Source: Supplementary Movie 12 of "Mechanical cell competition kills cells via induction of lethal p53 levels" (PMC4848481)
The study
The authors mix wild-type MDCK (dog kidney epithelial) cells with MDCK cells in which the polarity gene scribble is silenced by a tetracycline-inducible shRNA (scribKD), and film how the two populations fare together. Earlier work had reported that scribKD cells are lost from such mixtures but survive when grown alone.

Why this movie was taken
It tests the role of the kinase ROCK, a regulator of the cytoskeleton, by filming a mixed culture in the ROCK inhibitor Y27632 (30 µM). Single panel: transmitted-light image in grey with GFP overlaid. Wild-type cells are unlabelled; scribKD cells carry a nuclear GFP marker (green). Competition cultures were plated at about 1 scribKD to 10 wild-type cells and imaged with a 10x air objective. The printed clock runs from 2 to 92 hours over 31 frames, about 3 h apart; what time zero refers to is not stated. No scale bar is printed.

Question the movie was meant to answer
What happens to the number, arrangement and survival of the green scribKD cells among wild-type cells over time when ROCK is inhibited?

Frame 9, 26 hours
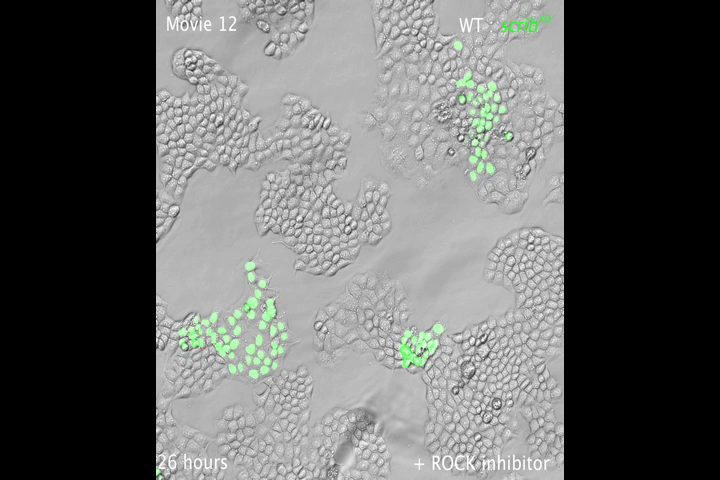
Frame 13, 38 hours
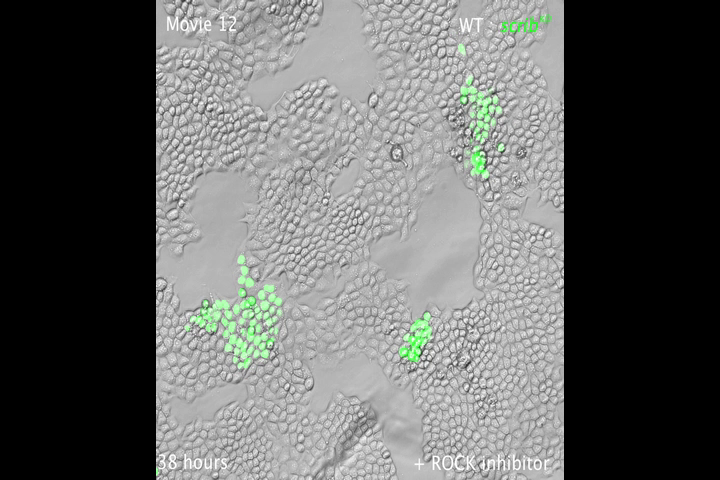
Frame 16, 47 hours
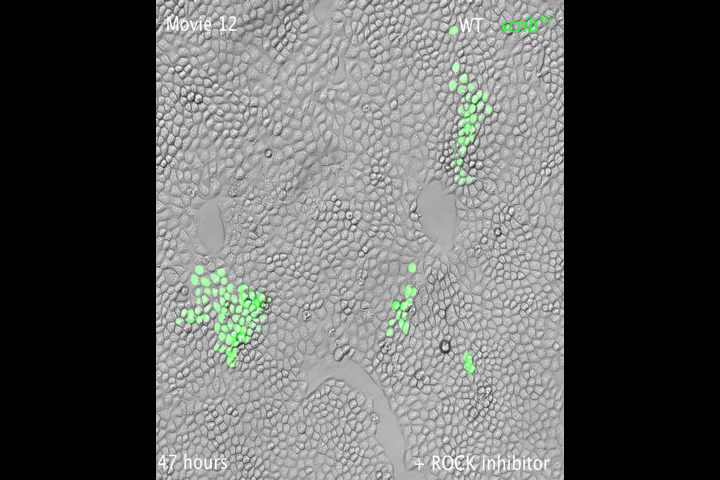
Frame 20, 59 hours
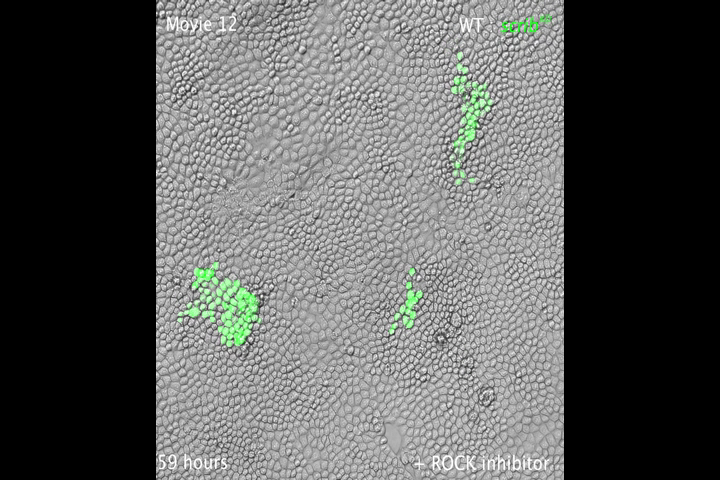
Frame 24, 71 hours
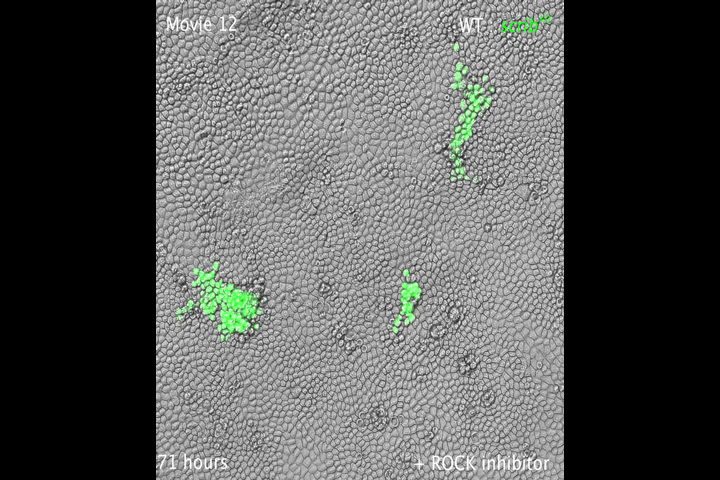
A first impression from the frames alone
Compaction is uncoupled from prompt elimination under Y27632. Seen: scribKD nuclei pack tightly as wild-type cells take their free edges (middle group by 26 h, large left group from about 38 h, its upper spread zone by 50 h). All three groups still persist to 92 h, and the enclosed upper-right group gains nuclei up to about 59 h. Known: scribKD cells are reported to be lost among wild-type cells. Inference: ROCK may act between crowding and death rather than in producing the crowding. The drug reached both genotypes, residual ROCK activity is unmeasured, and rounded cells are cleared slowly, so survival may be overstated.

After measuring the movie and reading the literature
Crowded scribble-deficient cells survive with ROCK blocked
With the enzyme ROCK blocked, three patches of scribble-deficient cells in one filmed field were still present after 92 hours among normal neighbours, two of them clearly more crowded; the authors report this themselves, although one patch shrinks late and a small detached clump disappears.

The tests that would prove the mechanism, a matched untreated culture and removal of ROCK by genetics, cannot be run on this movie. What can be measured is survival and crowding in three patches in one field.

Cells lacking Scribble are normally crowded by wild-type neighbours and die. Under Y27632, all three main patches are still there at 92 h. Crowding without measurable net loss is seen in two of three. In the left patch the count stays near 60 from 38 to 68 h while the outline shrinks 32%. In the upper-right patch the outline shrinks 27% from 20 to 62 h while nuclei rise from 34 to 42, with a dip at 41-44 h. The middle patch looks tight by 26 h, but its nuclear spacing hardly changes. In the untreated mixture of Movie 1, green area falls 70% within 24 h of its peak, against 11% here.

Several measurements go the other way. Total green area still falls 27% from 35 to 92 h. The left patch declines after 68 h, with single green bodies outside it. Between 38 and 41 h the middle patch loses over a third of its green area, and a small clump appears and is gone by 56 h. That interval has the only field jump, and debris vanishes; with media changes every 2-3 days, I infer loose cells were dislodged. Movie 1 also loses almost half its green area in one 2 h step, so its contrast may be sharpened by handling. Wild-type cells also become smaller, and Movie 7 does not discriminate.

The paper already states the finding: ROCK inhibition prevents out-competition "with no appreciable cell death observed even though cells were compacted far beyond standard competition densities", citing this movie and Fig. 4m. It also supplies checks the reader wanted: dimmer phospho-myosin with the drug (Supplementary Fig. 6) and, in compressed pure scribKD culture, lower caspase-3 and partly lower phospho-p38. Because crowding there was imposed mechanically, this is the best support for ROCK acting after crowding. The rescue is partial.

Y-27632 has effects beyond ROCK in keratinocytes (PMC10508688), so the cause stays inferred. Whether protection lasts or only delays loss is undecided: one patch of three hints at delay. The observation is largely sound but is the authors' own conclusion, and I score it low.

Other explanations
1. General crowding, not wild-type-driven compaction. For: wild-type texture also tightens; the middle group shows no clear density rise. Against: outlines of left and upper-right groups shrink 32% and 27% at flat or rising count. About 25% as the main cause of packing; surely contributes.
2. Dead or dying cells retained and counted as survivors. For: granular rim, overlapping bright GFP, no viability marker. Against: upper-right count rises to 62-71 h, the middle group recovers after 41 h, and Fig. 4l shows lower caspase-3. About 15%, higher for the left core after 74 h.
3. Off-target or pro-proliferative action of Y27632 at 30 µM. For: PMC10508688 reports effects beyond ROCK1/2 in keratinocytes. Against: nothing decisive; lower P-myosin shows ROCK was hit but does not exclude other targets. About 20%; not excluded.
4. Patch size or later enclosure differs from untreated movies. For: no size-matched control. Against: sizeable Movie 1 patches collapse and the small middle group persists. About 15%.
5. Handling. The 38-41 h drop coincides with the field jump and lost debris, and Methods state media changes every 2-3 days; dislodged cells are likely (about 75% for this one event, inference). Movie 1 likewise loses about 45% of GFP area in one 2 h step (2,468 to 1,372, frames 21-22) with a brightness change but a 2 px shift, so a wash may sharpen the untreated loss too; this weakens the contrast and is unproven.
Rivals overlap, so the figures do not add to 100%.

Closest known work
PMC4848481 (opened): same movie, same observation, same interpretation. Left as new: only the per-group time course, the 38-41 h handling step and the late left-patch shrinkage.
PMC13382627 (opened at matching passages): Rpl24-knockdown MDCK losers are compacted by normal neighbours and die; 4-PBA suppresses compaction-induced death. Differs: independent of p38 and p53, and no ROCK passage was returned.
PMC10508688 (opened at matching passages): Y-27632 acts beyond ROCK in keratinocytes; bears on specificity only.
PMC4914932 (abstract only): extrusion of YAP-active MDCK cells; different loser genotype.

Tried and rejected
First segmentation dropped: clipped boxes and undercounted packed nuclei. Middle group in a check was clipped after 38 h and remeasured. The fall to 32 resolved left nuclei at 92 h was not read as death, because nuclei overlap. Transmitted-light roughness near green cells exceeds that far away at every time tested (22.3 v 16.1 at 41 h; 41.0 v 34.0 at 92 h), so it does not show a late burst of debris. The left and upper-right groups both lose GFP area in the same 86-89 h step (2,370 to 2,068; 1,742 to 1,561) while the middle rises (728 to 763), so a focus or handling effect there was considered and not excluded. Absolute density was not compared across movies.

